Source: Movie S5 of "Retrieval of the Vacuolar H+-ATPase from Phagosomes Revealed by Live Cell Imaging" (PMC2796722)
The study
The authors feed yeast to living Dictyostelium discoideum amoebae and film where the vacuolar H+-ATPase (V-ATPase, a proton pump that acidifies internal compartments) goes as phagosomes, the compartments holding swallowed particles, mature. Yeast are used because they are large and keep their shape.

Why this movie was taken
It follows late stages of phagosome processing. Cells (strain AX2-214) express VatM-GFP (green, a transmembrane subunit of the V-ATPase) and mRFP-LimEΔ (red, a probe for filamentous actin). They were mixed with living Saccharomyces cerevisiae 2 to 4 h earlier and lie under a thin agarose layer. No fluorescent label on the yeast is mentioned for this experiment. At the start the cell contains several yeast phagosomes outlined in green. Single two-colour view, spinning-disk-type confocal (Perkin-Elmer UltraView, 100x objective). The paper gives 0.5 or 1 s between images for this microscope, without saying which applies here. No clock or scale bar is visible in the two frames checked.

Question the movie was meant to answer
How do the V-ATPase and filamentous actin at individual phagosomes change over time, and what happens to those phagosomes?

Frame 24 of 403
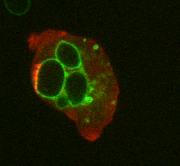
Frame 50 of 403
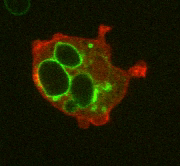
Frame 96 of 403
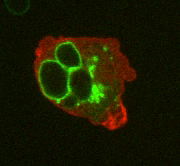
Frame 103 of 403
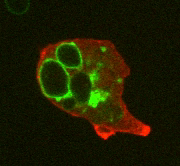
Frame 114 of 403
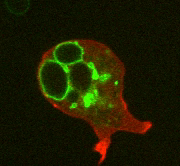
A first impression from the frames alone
V-ATPase is lost long before any detectable actin coat forms. Seen: the VatM rim of the third phagosome dims from about frame 50 and is nearly gone by 96-103, with no LimE coat. The first LimE puncta are at about 262-265, and a partial arc forms by 276-280. Established: WASH-dependent actin is needed for V-ATPase retrieval in Dictyostelium. Inference: either retrieval uses actin too sparse or brief for LimE in one plane, or the visible coat does a different, later job such as preparing the compartment for docking or release. The neighbouring phagosomes keep their rims, so bleaching does not explain the loss.

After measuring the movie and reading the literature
Proton pump mostly leaves before visible actin arrives
In the one amoeba filmed here the acid pump drains gradually from one swallowed-yeast compartment, and a bright patchy actin coat appears only after most of the pump has gone and before the yeast is expelled, an order the source paper already reports.

Two tests limited this finding. My detector misses weak actin: an added arc as bright as the cytosol was found in only 9 of 27 frames. And VatM loss is not shown to be complete long before the coat in any of 3 phagosomes. What stands is the order: the bright LimE coat follows bulk VatM loss in 3 of 3 scorable phagosomes, in 2 cells. The source paper already reports that order.

In this movie the third phagosome's free rim falls from 103 grey levels to 69 at frames 101-110, 47 at 181-190 and 25 at 251-260, while two neighbours keep bright rims, so bleaching is not the cause. Relative to them it drops below half at frame 58 and is 28% at 96-103. "Nearly gone by 96-103" is therefore wrong: the rim is about 68 against a floor of 20. Rim excess flattens at about frame 201, but the peak statistic nears floor only at 256-263. Continuous LimE starts at 263 and peaks at 278 on 43% of the perimeter. The gap after complete loss is thus anywhere from almost none to about 60 frames, near one second each.

In S6, two adjacent phagosomes gain coats at frames 152-156, one to five frames after VatM reaches its final low level. One has scattered red pixels earlier, while VatM is still above that level. At frame 100, where the caption says VatM is no longer detectable, both rims remain above cytosol. S7 shows no clear coat and is hard to score.

The paper describes VatM loss over three minutes without actin signal, then actin at several points within two minutes, possibly positioning the phagosome for exocytosis, and draws it in Fig. 7. VatM loss is not a general requirement for actin: Fig. 6 shows LimE on VatM-bearing phagosomes in premature exocytosis. The Fig. 3A panel labelled 196 s looks like frame 256.

Cause is untested. The movie shows pump loss, a nearby vesicle cloud, then actin, then release. Later papers I opened say WASH-driven actin removes V-ATPase; the primary report could not be opened. Since weak or out-of-plane actin would be missed, there is no demonstrated conflict. Z-stacks with WASH and LimE would be needed to separate an early retrieval pool from the late coat.

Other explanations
1. Retrieval truly independent of actin: no bright LimE seen in S5, but the detector misses weak patches, and opened papers describe WASH-dependent retrieval. About 0.15.
2. WASH/LimE patches out of plane or below detection during the loss: not excluded; overlaps the sparse-actin reading. About 0.6 together.
3. Focus or bleaching explains the whole VatM loss: neighbours keep rims, and green stays absent when the red edge is clear at 271-300. Below 0.05. Focus may affect values at about 191-240 (lumen/cytosol red ratio up to 0.43).
4. The bright coat drives the bulk loss: 0 of 3 phagosomes show it first. Below 0.03. It could help remove the last residue: about 0.15, since residual VatM reaches the floor close to coat onset.
5. VatM loss is required for any actin coat: counts against a general rule, because Fig. 6 shows strong LimE around prematurely exocytosed phagosomes that carry VatM (a different event; movies S10, S11 not opened).

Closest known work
PMC2796722 (opened, source; nearest): same cell, order and proposed role. What is left is only a time course and a caution on how complete the loss is when actin appears. Its Discussion also cites earlier reports of actin coats on late neutral but not acidic endosomes.
PMC5450189 (opened): WASH and F-actin cluster V-ATPase for removal; F-actin and Arp2/3 lie on post-lysosomes and peak at exocytosis. Differs: dextran vesicles and other markers, with actin at the start of removal.
PMC5900056 (opened): VatM lost before exocytosis of Cryptococcus; WASH-null cells do not expel heat-killed yeast (60 phagosomes). No LimE timing in the passages read.
PMC3105540 (Carnell 2011): not in the open collection; known only through the two papers above.

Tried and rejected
Earlier claim that VatM is near cytosol by 205-215 and the gap is about 50 s: narrowed after the floor test. Earlier claim that the LimE negative is meaningful: narrowed to strong coats after the injection test. First S6 tracker lost both phagosomes after about frame 134, discarded; remeasured with hand-placed and interpolated centres. Before that loss it scored up to 18% red on A's rim at 92-97, and a check scored 10% on A at frame 120, when A lay near the cell edge; cortex is likely but was not separated. Bleaching and duplicated frames rejected. S7 not scored.

